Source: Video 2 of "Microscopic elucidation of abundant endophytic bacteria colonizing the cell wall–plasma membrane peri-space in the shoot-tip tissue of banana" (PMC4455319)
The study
The authors look for bacteria living naturally inside banana (Musa sp.) shoot tips. They cut the tissue by hand, stain it fresh and unfixed with components of a Live/Dead bacterial viability kit, and image it live.

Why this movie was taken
It is one of three confocal time-lapses of cv. Grand Naine shoot-tip leaf-sheath tissue in a single x-y plane, from a fresh section about 50–100 µm thick. The only dye named is SYTO 9, a green-fluorescent nucleic acid stain used in the kit to label bacteria with intact membranes; it is not strictly specific to bacteria. Here the signal is shown in white on black, in a single panel. It was taken with a ×63 objective (488 nm excitation) over 30 s and converted to avi with ImageJ; the authors warn that such converted files play about five times faster than real time. No clock or scale bar is visible in the frames supplied.

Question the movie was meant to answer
Where is SYTO 9 signal found in the living tissue, and does any of it change position during the recording?

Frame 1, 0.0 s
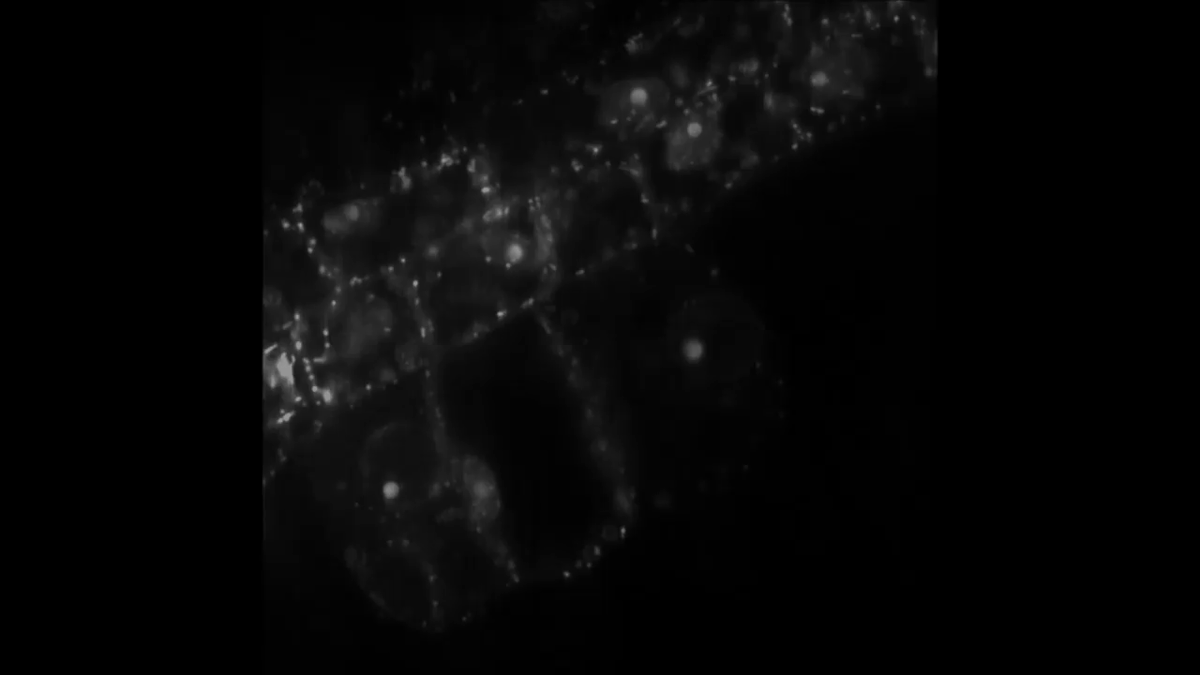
Living banana leaf-sheath cells are being asked where they hold nucleic acid, and whether any of those stained bodies move. In a vacuolated plant cell, a thin layer of cytoplasm lines the wall and carries the nucleus, mitochondria and plastids around a large central vacuole, and myosin motors on actin normally keep many of these organelles moving. SYTO 9 crosses intact membranes and brightens on binding DNA or RNA, so it can light up bacteria, but also host nuclei and possibly the DNA-containing organelles. A later banana study reports that mitochondria and plastids took up SYTO 9 only after detergent treatment (PMC4038436), and in tobacco SYTO 9 dots did not overlap a mitochondrial dye (PMC12122750). Both lean toward bacteria, but neither test is part of this movie.

At the start, the host nuclei are recognisable as large, faint rounded bodies, several with one intense round spot that is probably the RNA-rich nucleolus. The dark interiors are probably vacuoles, although some cells may have been emptied by cutting. Many much smaller dots and a few short rods line the cell margins in rows, densest in the band of smaller cells, with a saturated clump where that band is cut off by the border of the recorded field. Their size and shape would suit bacteria between wall and plasma membrane, but equally mitochondria or plastid nucleoids in the cortical cytoplasm; one optical plane cannot separate these. A single frame cannot show motion, so the next test is whether dots travel in a directed way, jiggle in place or stay fixed.

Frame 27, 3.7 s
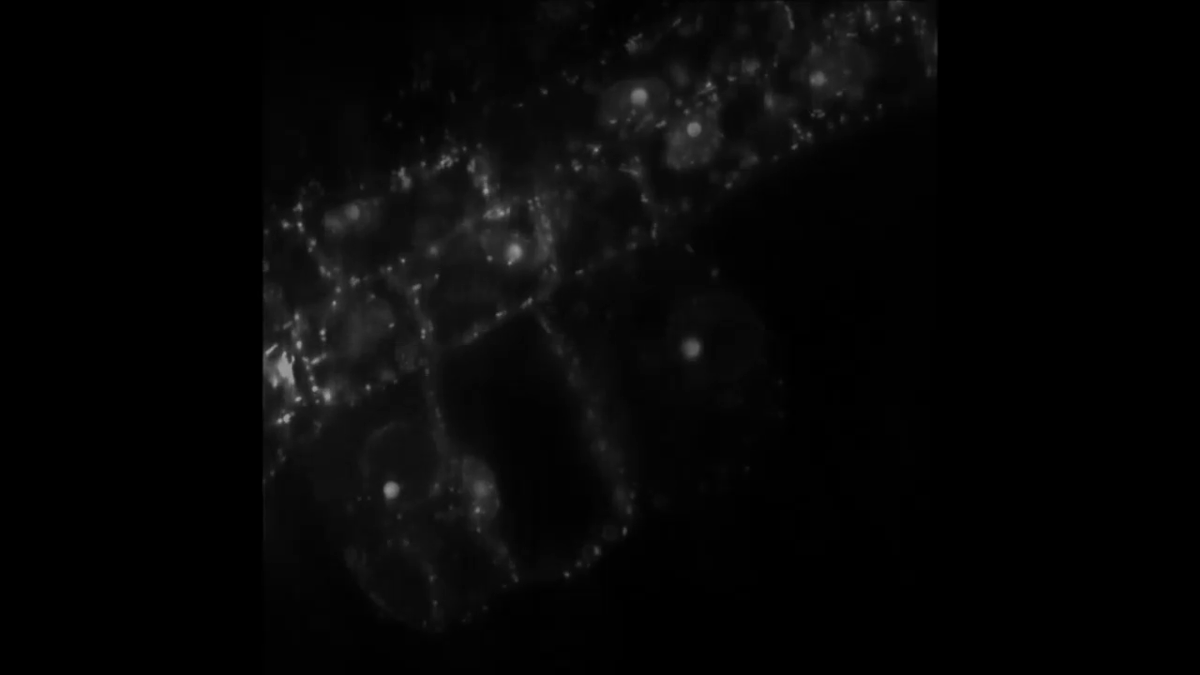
A few of the small stained bodies do shift, but only locally, and no dot makes a long directed run along a cell margin. Next to the bright clump, a short rod swings from lying across the cell to a tilt, its far end rising while the near end stays almost in place. Two dots just beyond it close to about half their former separation, mostly by about 1.9 s. Beside the nucleus farthest from the clump, a fused pair of dots opens into a small ring, and a dot over that nucleus creeps about its own width. Neighbouring rods, most of the bead-like row and most nucleoli hold position, so the tissue has not simply drifted. The exception is the nucleolus of the large, faint body outside the small-cell band, which already shifts by about a sixth of its diameter.

Pivoting about one end suggests a body held or crowded there and free at the other. A loosely attached bacterium buffeted by Brownian motion would do this, but so would a mitochondrion tugged by actin and myosin. Movement alone therefore does not identify bacteria. Streaming may be weak in this cut tissue, or the interval too short to show it; the uncertain playback rate prevents a reliable speed estimate.

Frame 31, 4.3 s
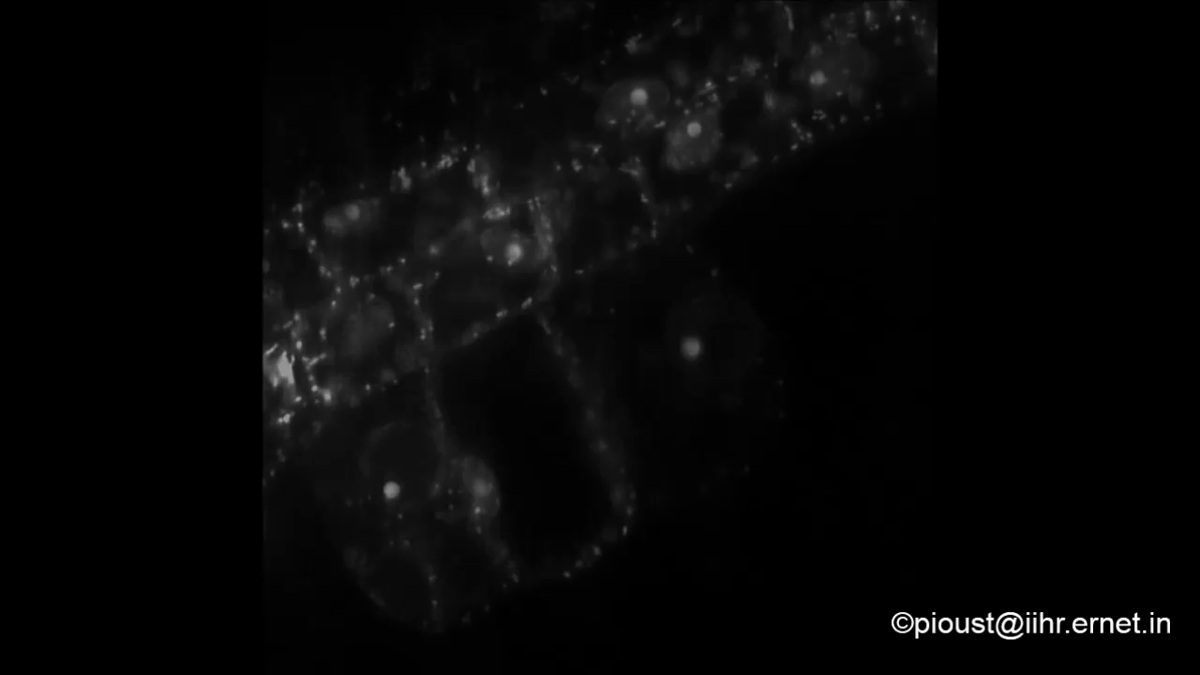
The small stained bodies keep making only short, local movements. Beside the bright clump, the rod that had pivoted holds its tilt, but its near end now reaches the bead-like row and its outer end looks like a separate dot. If the rod has really slipped toward the row, it was not firmly anchored at that end, which weakens the tethered-pivot idea. It may instead be two or more bodies in loose contact, or a rod tipping partly out of the optical plane, which would change its outline without much travel.

Nearby, the two dots that had drawn together stay close and are harder to separate. Nuclei, nucleoli and most dots along the cell margins keep their places. This fits confined jiggling better than streaming, but still cannot distinguish bacteria from mitochondria or other DNA-containing organelles.

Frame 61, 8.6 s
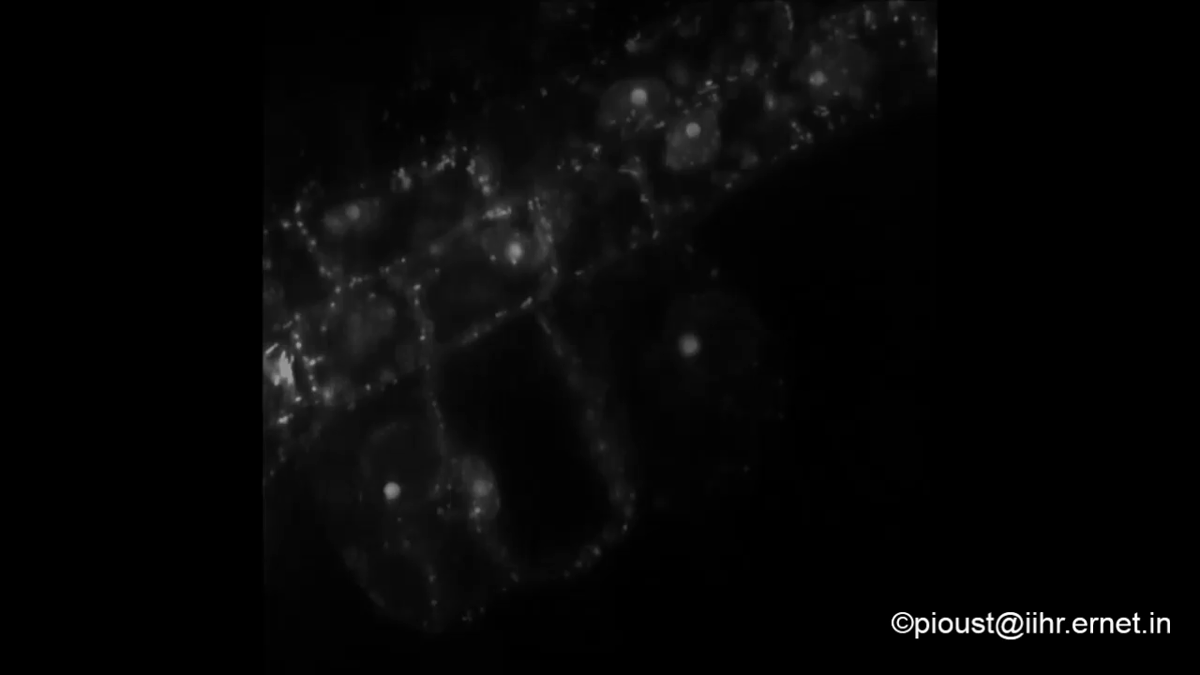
The small stained bodies are still shifting locally, and some now seem to move in depth as well. Beside the bright clump, the former rod has become a bright body next to the bead-like row with a fainter dot just beyond it. A rigid bacterium would look shorter like this if it tipped out of the optical plane, but two separate bodies drawing together would look the same, so the single-rod reading stays doubtful.

Nearby, the two dots that had come together have given way to one fainter dot, and a bright body below the rod fades gradually to a blur, while a new dot sharpens just above the top of the row by about 8 s. Because some bodies fade as others appear and their neighbours stay bright, they have probably crossed the focal plane rather than bleached. The nucleus beside the large dark cell fits this too: its nucleolus brightens by about a tenth, as if coming into focus.

Most nucleoli and most of the rows along the cell margins stay essentially in place, and I see no sustained run along a wall. The nucleolus of the large, faint body outside the small-cell band keeps creeping, by about a fifth of its diameter. Loosely held bacteria jostled by thermal motion would fit the small bodies, as would organelles wobbling in cortical cytoplasm. Swimming and vigorous streaming remain unsupported.

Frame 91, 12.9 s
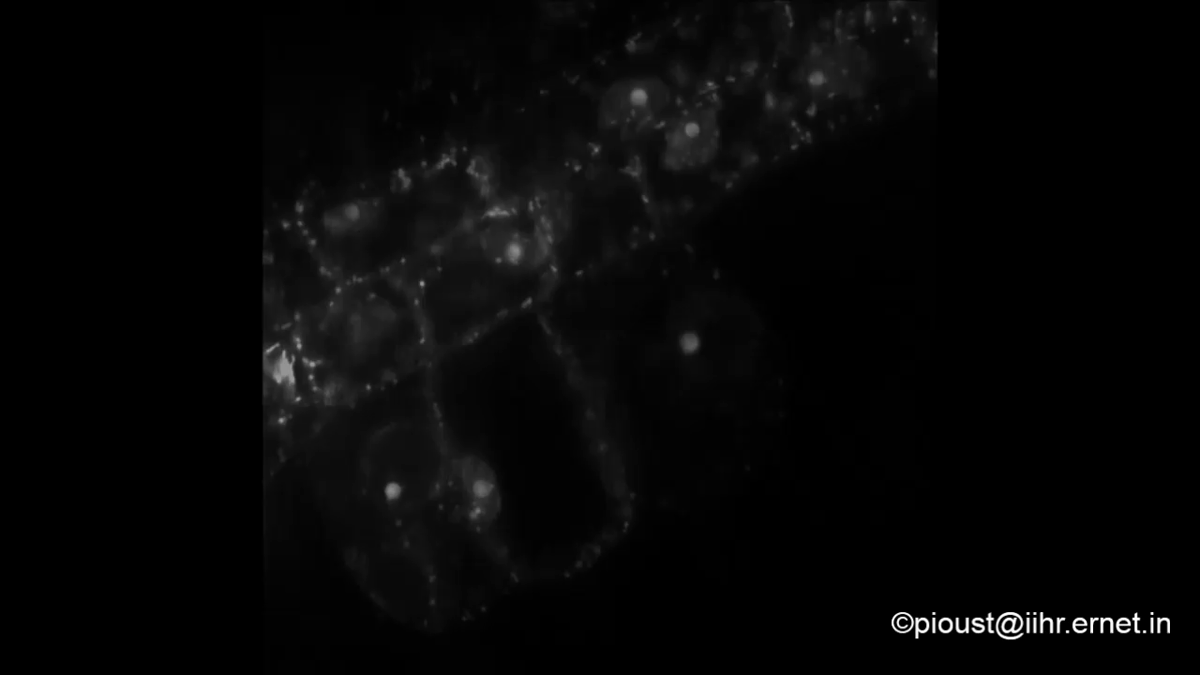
The small stained bodies mostly keep shifting within confined sites, but a few begin to leave theirs. Beside the nucleus farthest from the clump, the ring of dots turns and tightens at about 11 s and shifts by more than a dot's width, while the dot over that nucleus creeps on in the same direction as before. In the small-cell band, a dot at the edge of another nucleus moves about one width toward its nucleolus. In the bead-like row beside the clump, two upper dots move slightly closer together, and a short rod nearby turns to lie flatter with little travel. Another dot inside the adjacent cell fades to a blur, probably by leaving focus, while the nucleolus beside the large dark cell keeps brightening, probably by entering it.

Most nucleoli hold position, so these rearrangements are not whole-tissue drift; the one in the large, faint body creeps a little further. In tobacco-family leaf cells, streaming carries mitochondria and other organelles at a mean of 0.6–1.5 µm/s (PMC4591342), which over this interval should displace dots by several body lengths at either plausible playback rate. Most dots stay put, so streaming is weak or stopped in these cut cells, or the dots are not riding on it. Crowded bacteria jostled thermally, or stalled mitochondria, would fit the majority. The slow one-way creep of a few is less easily called jostling, though weak motor pulling and local flow are only guesses; swimming remains unsupported.

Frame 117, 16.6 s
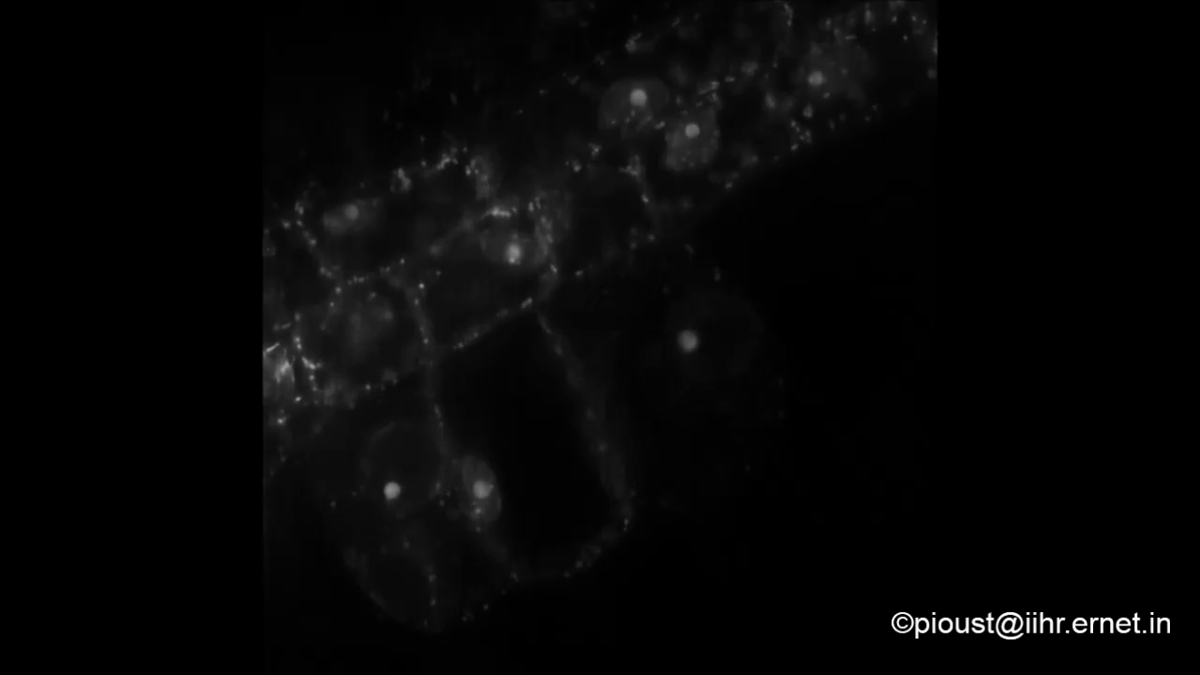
The stained material in the bright clump now loses signal abruptly: between about 13.6 and 14.7 s most of its saturated area disappears, then it dims more slowly, and the solid mass gives way to uneven, finger-like streaks. The rod beside it stays bright and the nucleoli barely dim, so general bleaching alone cannot explain the sudden step. Probably some of the material has shifted in depth or left sideways past the border of the recorded field, though local dye loss is possible. The clump could be packed bacteria or stained cell debris; the streaks do not resolve into countable cells.

Two small bodies now make net journeys. In the small-cell band, the dot at the edge of a nucleus covers about two and a half of its own widths in roughly two seconds, reaching the rim of the nucleolus by about 14.7 s and staying there. On the cell margin bordering the large dark cell, a dot separates from a stationary neighbour and moves about two widths along the wall. Movement this far in one direction is not just wobbling in place. Motor pulling, local flow or a loosely held body slipping along a surface would fit, and the movie cannot choose between them.

In the bead-like row, the bright body and its inner neighbour now form one short oblique rod, while the faint dot beyond stays separate. A tilting rod or two touching bodies would both fit. Most other margin dots hold their places, and none is identified as bacterial.

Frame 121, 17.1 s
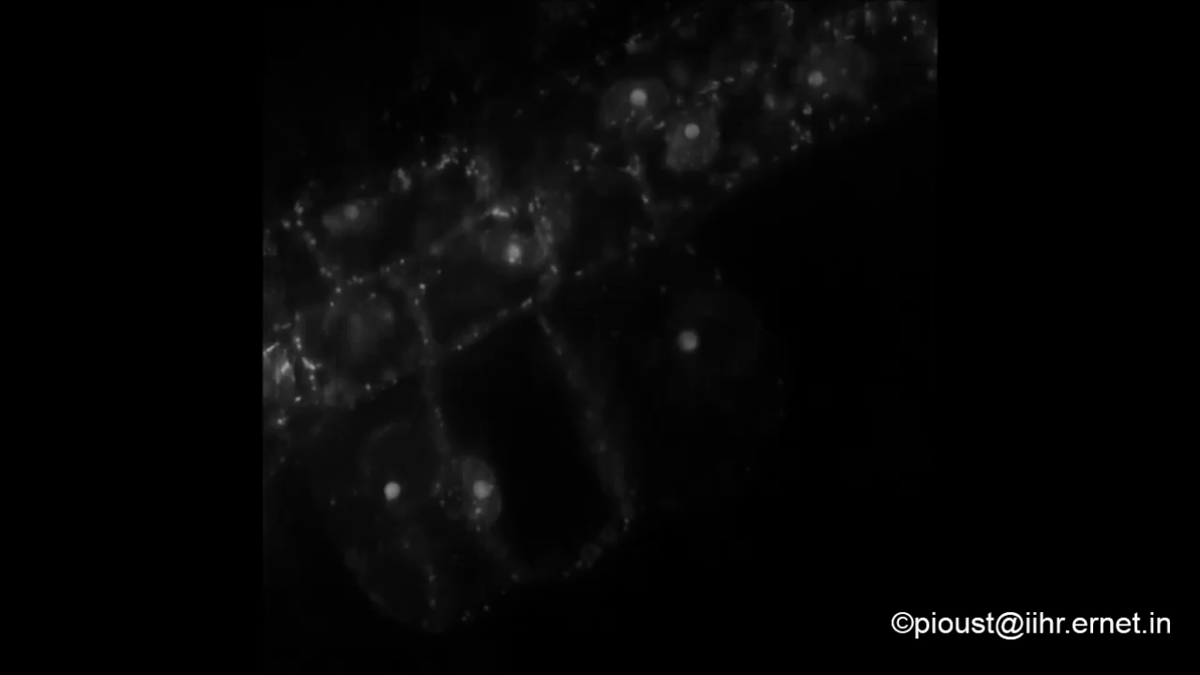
The stained bodies barely rearrange over this half-second, so the system is essentially holding its arrangement. Nuclei, nucleoli and the dots along the cell margins keep their places, including those on the oblique wall of the large dark cell, and the dot that had reached the nucleolus in the small-cell band stays at its rim.

In the bead-like row, the short oblique body keeps its position and tilt but now looks smoother and more continuous, while the faint dot beyond it remains separate. That slightly favours one rod lying more nearly in the optical plane, although two touching bodies would still fit.

In the clump, the short oblique streak stands out and its finer neighbours stay in place but soften. Faint detail softens across the whole field at the same instant, so this is compression rather than a change in the material. With no visible swimming or streaming, the interval is too short to separate bacteria from stalled organelles.

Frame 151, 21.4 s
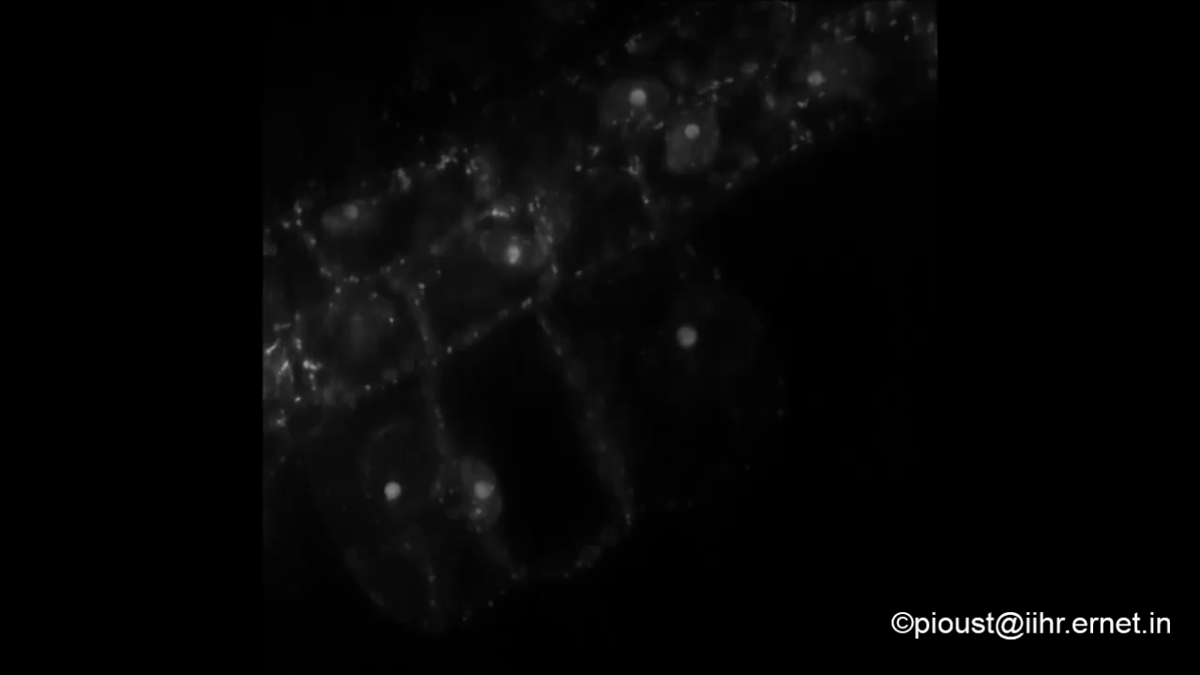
The stained bodies keep rearranging, mostly in place but with one clear journey along a wall. On the margin bordering the large dark cell, the dot that had left its stationary neighbour moves about two more of its own widths along the wall by about 19.6 s, then stops, brighter than before. It has covered more than four widths from its neighbour in one direction. This is slow, single-body travel, not streaming: fixed dots on the same wall do not follow it. Brief motor pulling on an organelle, or a bacterium sliding along the wall or pushed by local flow, would both fit. Beside the nucleus farthest from the clump, the tight cluster also shifts about two widths, while the dot creeping over that nucleus now slows.

In the bead-like row, the oblique body flattens by about 19.3 s and separates into a bright inner dot and a dimmer neighbour touching the outer dot. This weakens the single-rod reading: two or more bodies in contact now fit better, although a bent or unevenly stained body is possible. The paired dots above the row draw slightly closer.

The probable nucleolus in the large, faint body creeps by about 0.3 of its diameter, while other nucleoli barely move. The faint outline around it stays still, so the nucleolus is shifting within that body, or the nucleus is turning, rather than the whole cell settling. Most margin dots stay put, and bacterial identity remains unresolved.

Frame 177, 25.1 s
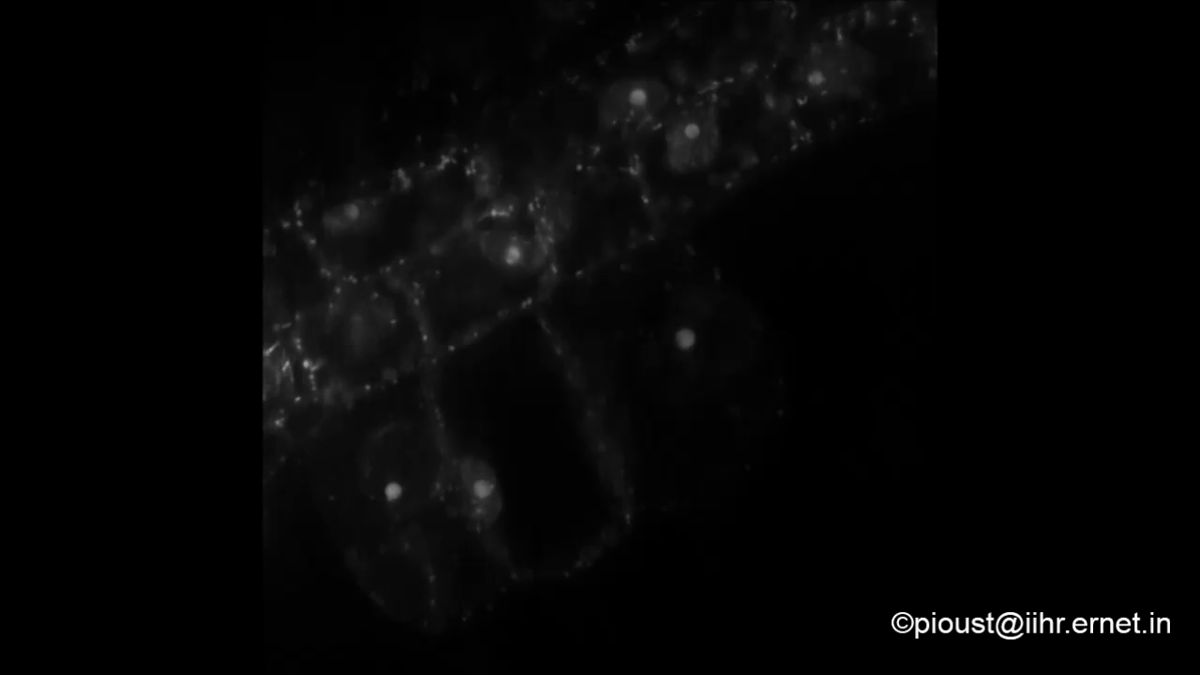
The stained bodies in the bead-like row now behave as separate objects. By about 23.9 s the bright inner dot has a dark gap beside it and stays put, while its neighbour turns from sloping down, away from the dot, to sloping up toward the faint outer dot, which it seems to join. This makes the single-rod reading unlikely. The neighbour could be a short bacterium pivoting on a contact point, or a mitochondrion turned by cytoskeletal pulling; its lower end stays near the column of dots below, which do not move.

The dot that had travelled along the wall of the large dark cell now only wavers around its new place, so its journey was a limited episode. The dot that had crept over the nucleus farthest from the clump likewise stops advancing and drifts slightly back. Such stops suit a body caught at a new contact, but also a cargo released by its motor.

The probable nucleolus in the large, faint body moves sideways and partly back along its earlier path, so its drift is not a steady slide in one direction, while other nucleoli and most margin dots hold still. Turning or shuffling of the nucleus inside that body fits better than slow settling of the cell. No streaming or swimming is evident.

